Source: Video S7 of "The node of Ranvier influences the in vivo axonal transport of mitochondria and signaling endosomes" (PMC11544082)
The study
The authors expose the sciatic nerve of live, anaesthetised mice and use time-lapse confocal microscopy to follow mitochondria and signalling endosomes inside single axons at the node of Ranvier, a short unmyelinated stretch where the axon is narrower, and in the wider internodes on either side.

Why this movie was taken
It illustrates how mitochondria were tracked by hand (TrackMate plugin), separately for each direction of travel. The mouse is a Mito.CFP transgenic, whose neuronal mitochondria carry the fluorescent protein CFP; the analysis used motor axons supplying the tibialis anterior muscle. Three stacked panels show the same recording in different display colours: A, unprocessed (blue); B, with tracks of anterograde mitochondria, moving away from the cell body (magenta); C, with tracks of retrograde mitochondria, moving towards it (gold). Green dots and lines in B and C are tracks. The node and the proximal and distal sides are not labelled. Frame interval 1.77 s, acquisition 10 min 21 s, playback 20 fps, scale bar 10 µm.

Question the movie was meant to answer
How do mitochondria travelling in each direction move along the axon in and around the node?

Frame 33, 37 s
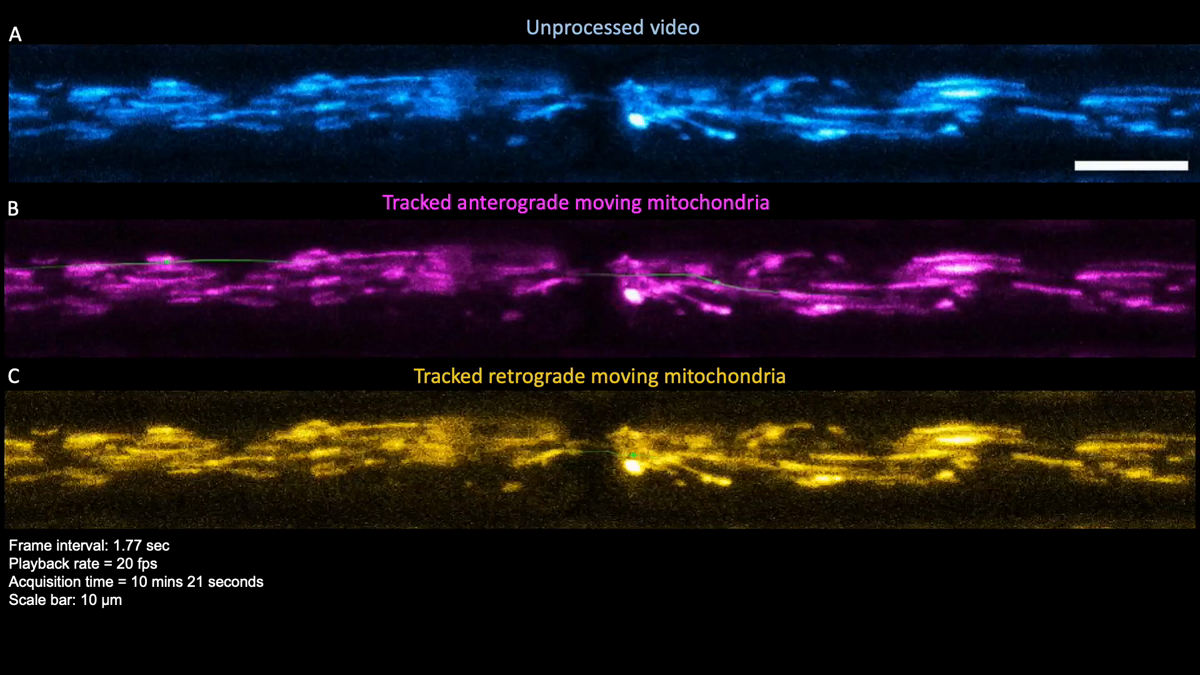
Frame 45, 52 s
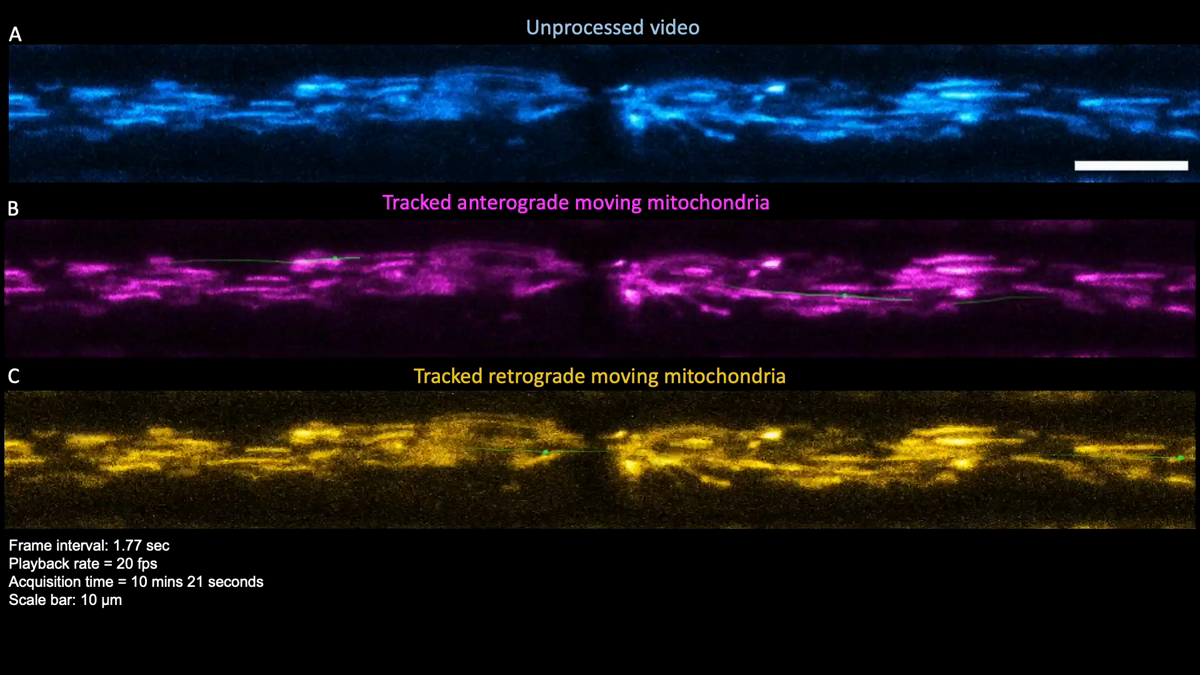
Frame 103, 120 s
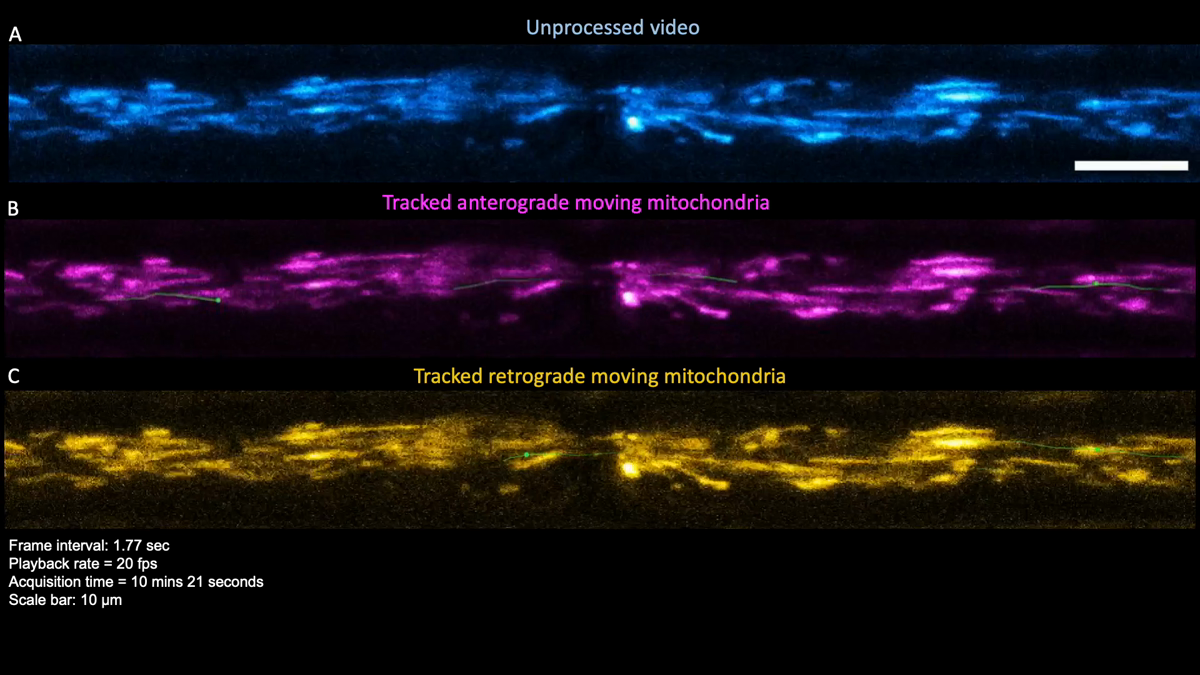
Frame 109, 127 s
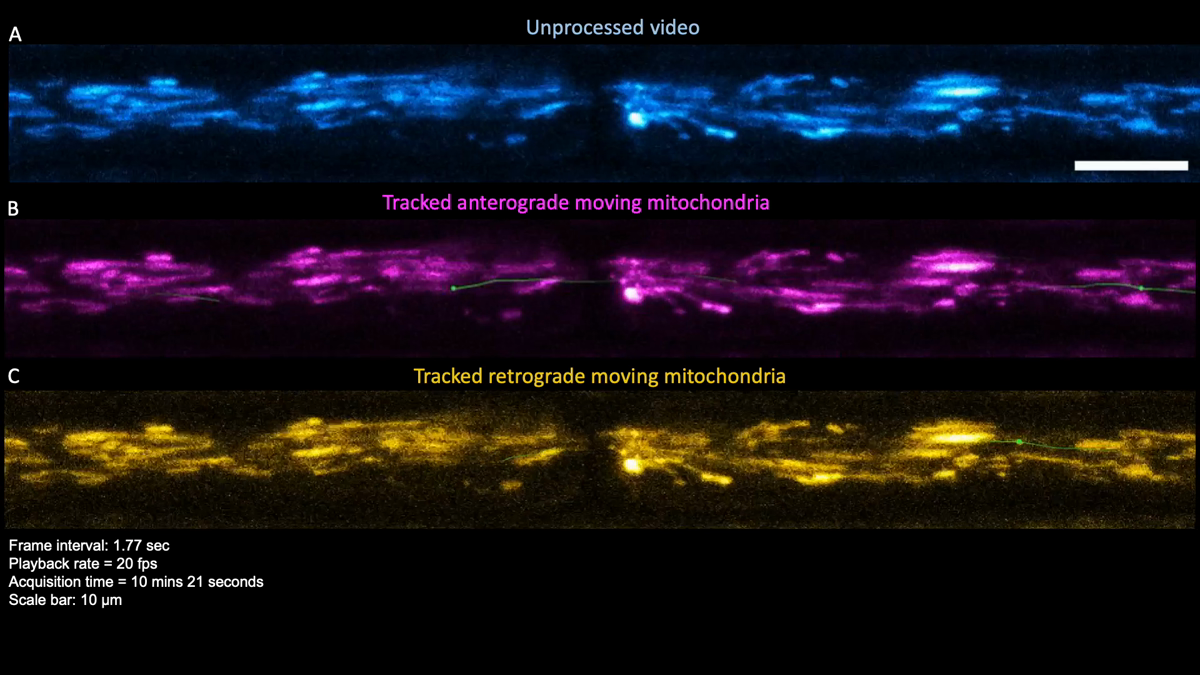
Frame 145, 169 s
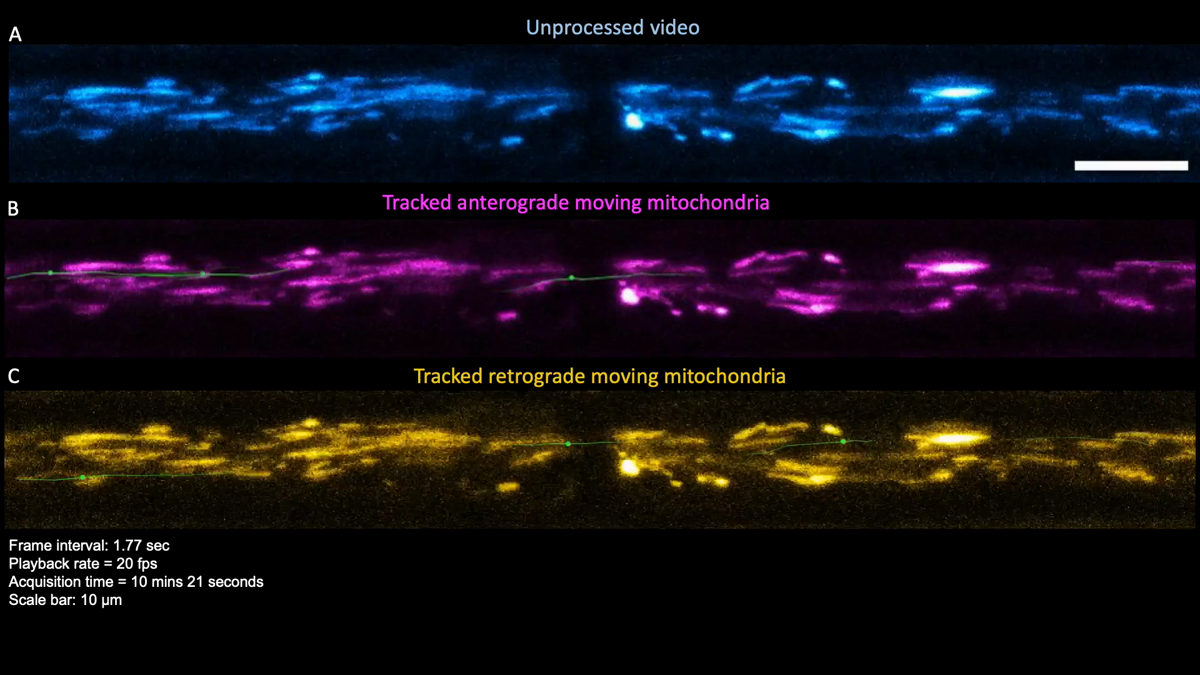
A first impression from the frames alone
Several retrograde mitochondria lose speed before the narrow part, not within it. Seen in the tracks: one creeps along the distal edge until 42 s, then crosses at about 0.8 µm/s. Another approaches at about 0.35 µm/s (192–213 s), then crosses at 0.5. A third makes 0.4 on the approach and 0.5 across (286–299 s). A fourth arrives at about 1.3 µm/s and almost halts for 7 s beside the cluster (535–542 s). If narrow calibre alone set the speed, the slowest stretch should be inside the gap. Inference: the entrance is the barrier, through drag or contact with the parked cluster, microtubules rearranging as they funnel inward, or a local signal acting on dynein. This could also feed the distal cluster. At least one retrograde mitochondrion entered without slowing, so the barrier is not obligatory.

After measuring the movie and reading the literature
Mitochondria slow around a nerve node, already plotted
In one nerve fibre, mitochondria heading back to the cell body often slow just before the narrow node, but several stop inside it too, and the source paper already plots this slow zone.

Mitochondria heading for the cell body must funnel from a wide internode through the narrow node of Ranvier. The first reader saw several lose speed at the distal lip, beside a parked cluster, and proposed that the entrance, not the narrow part, is the barrier.

I recovered the authors' track dots, removed duplicate frames and drift, and placed each step relative to the gap. The part that failed comes first: the slow point is not confined to the approach. Of eleven retrograde crossing segments, the slowest five seconds fell at the lip in five, inside the gap in five and at its proximal edge in one. Pooled lip and gap speeds, 0.40 and 0.47 µm/s, cannot be told apart. One mitochondrion visibly stands still inside the gap for about 7 s, and the reader's own fourth example nearly halts there after leaving the lip.

What holds is slowing relative to the distal approach: 0.69 µm/s at 8-14 µm falls to 0.40, and five of six tracks with both zones slow down. In five of seven the lip is slower than the gap, clearly so in three. Two of the four examples hold as described.

The paper already carries out the proposed check. Fig. S4D plots retrograde mitochondrial speed in five mice; its minimum lies about 3 µm distal to the node centre, just outside the constriction, while pausing is highest within it. The text reports slowing on approach.

Is it an entrance effect? The evidence conflicts. In this axon anterograde mitochondria, which leave by the distal lip, pass it at 0.66 µm/s while retrograde ones make 0.40. That favours entry-side slowing and goes against a zone equally slow for both. But the side-by-direction interaction excludes zero only with edges chosen after seeing the data, only four of twelve anterograde tracks are slower at their own entrance than in the gap, and in Fig. S4A the anterograde minimum sits at the same distal position as the retrograde one. I favour the nodal slow zone already plotted, at about 55%.

No cause was tested. Simple drag on the cluster is weakened by anterograde traffic passing it without marked slowing. A lip minimum would not refute calibre, since the axon tapers there. Retrograde feeding of the cluster is not supported: the paper points to anterograde mitochondria.

No other movie has tracked mitochondria. Endosomes in mmc5 also look slow around the node, but those tracks are contaminated. The result is real, narrower than claimed, and already in the paper's plots.

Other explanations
1. Entry-side slowing, direction-dependent (about 30%). For: distal-lip difference between directions above; side-by-direction interaction -0.30 [-0.46, -0.11] with edges at 1-4 µm. Against: those edges were chosen after seeing the profiles; with the zones set earlier it is -0.16 [-0.36, +0.08]; only 4 of 12 anterograde tracks were slower at their entry than in the gap; Fig. S4A,D differ by only about 0.01-0.03 µm/s between directions at -3 and +3 µm by eye.
2. Drag on the parked cluster (about 15%, may overlap). For: the retrograde trough overlaps it. Against: anterograde mitochondria pass it at 0.66 µm/s, and halts occur in the gap clear of it. No cluster-free node to compare.
3. Calibre alone. Fig. S5 finds no correlation with axon width within each sub-domain (retrograde distal r=-0.46, p=0.08), but both speeds are lower in the narrow sub-domain as a whole, and the lip includes the taper; a lip minimum would not refute it.
4. Measurement effect (contributes): hand-placed dots within a bright cluster, catch-up jumps, superimposed dots, lost speed on paths that bend in y or z. A visible mitochondrion at the gap halt argues it is not all clicking error.
5. Chance stop-and-go: many long halts are internodal, but the pooled dip against the distal approach excludes zero.

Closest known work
PMC11544082 (opened): nearest; same experiment, with the five-mouse retrograde profile. Left over: the breakdown by individual track, and a possible difference between directions at the distal lip in one axon. PMC3876979 (opened at passages): live mouse saphenous nerve mitochondria, 0.30 µm/s at rest, no activity-driven accumulation near nodes; no speed-versus-position profile in the passages read. PMC7954336 (abstract only): neurofilaments faster in the node, opposite sign, other cargo. PMC7873188 (abstract only): vesicle precursors pause at microtubule ends; not nodes.

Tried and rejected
Panel B detection swamped by title text, redone with a tighter crop (a few dots missed). Node kymograph cannot resolve retrograde passage through the cluster. mmc5 endosomes: a check gave no tracks, a check used the wrong panel (void). A check used the right panel: speed 0.65 µm/s at 0 to +3 µm against 1.09 at +3 to +6 and 1.44 at +6 to +9, but halos created duplicate tracks and similar or lower values occur at static spots elsewhere (0.26 at -21 to -18, 0.56 at +30 to +33), so it is only suggestive. mmc3, mmc6, mmc7 viewed only.

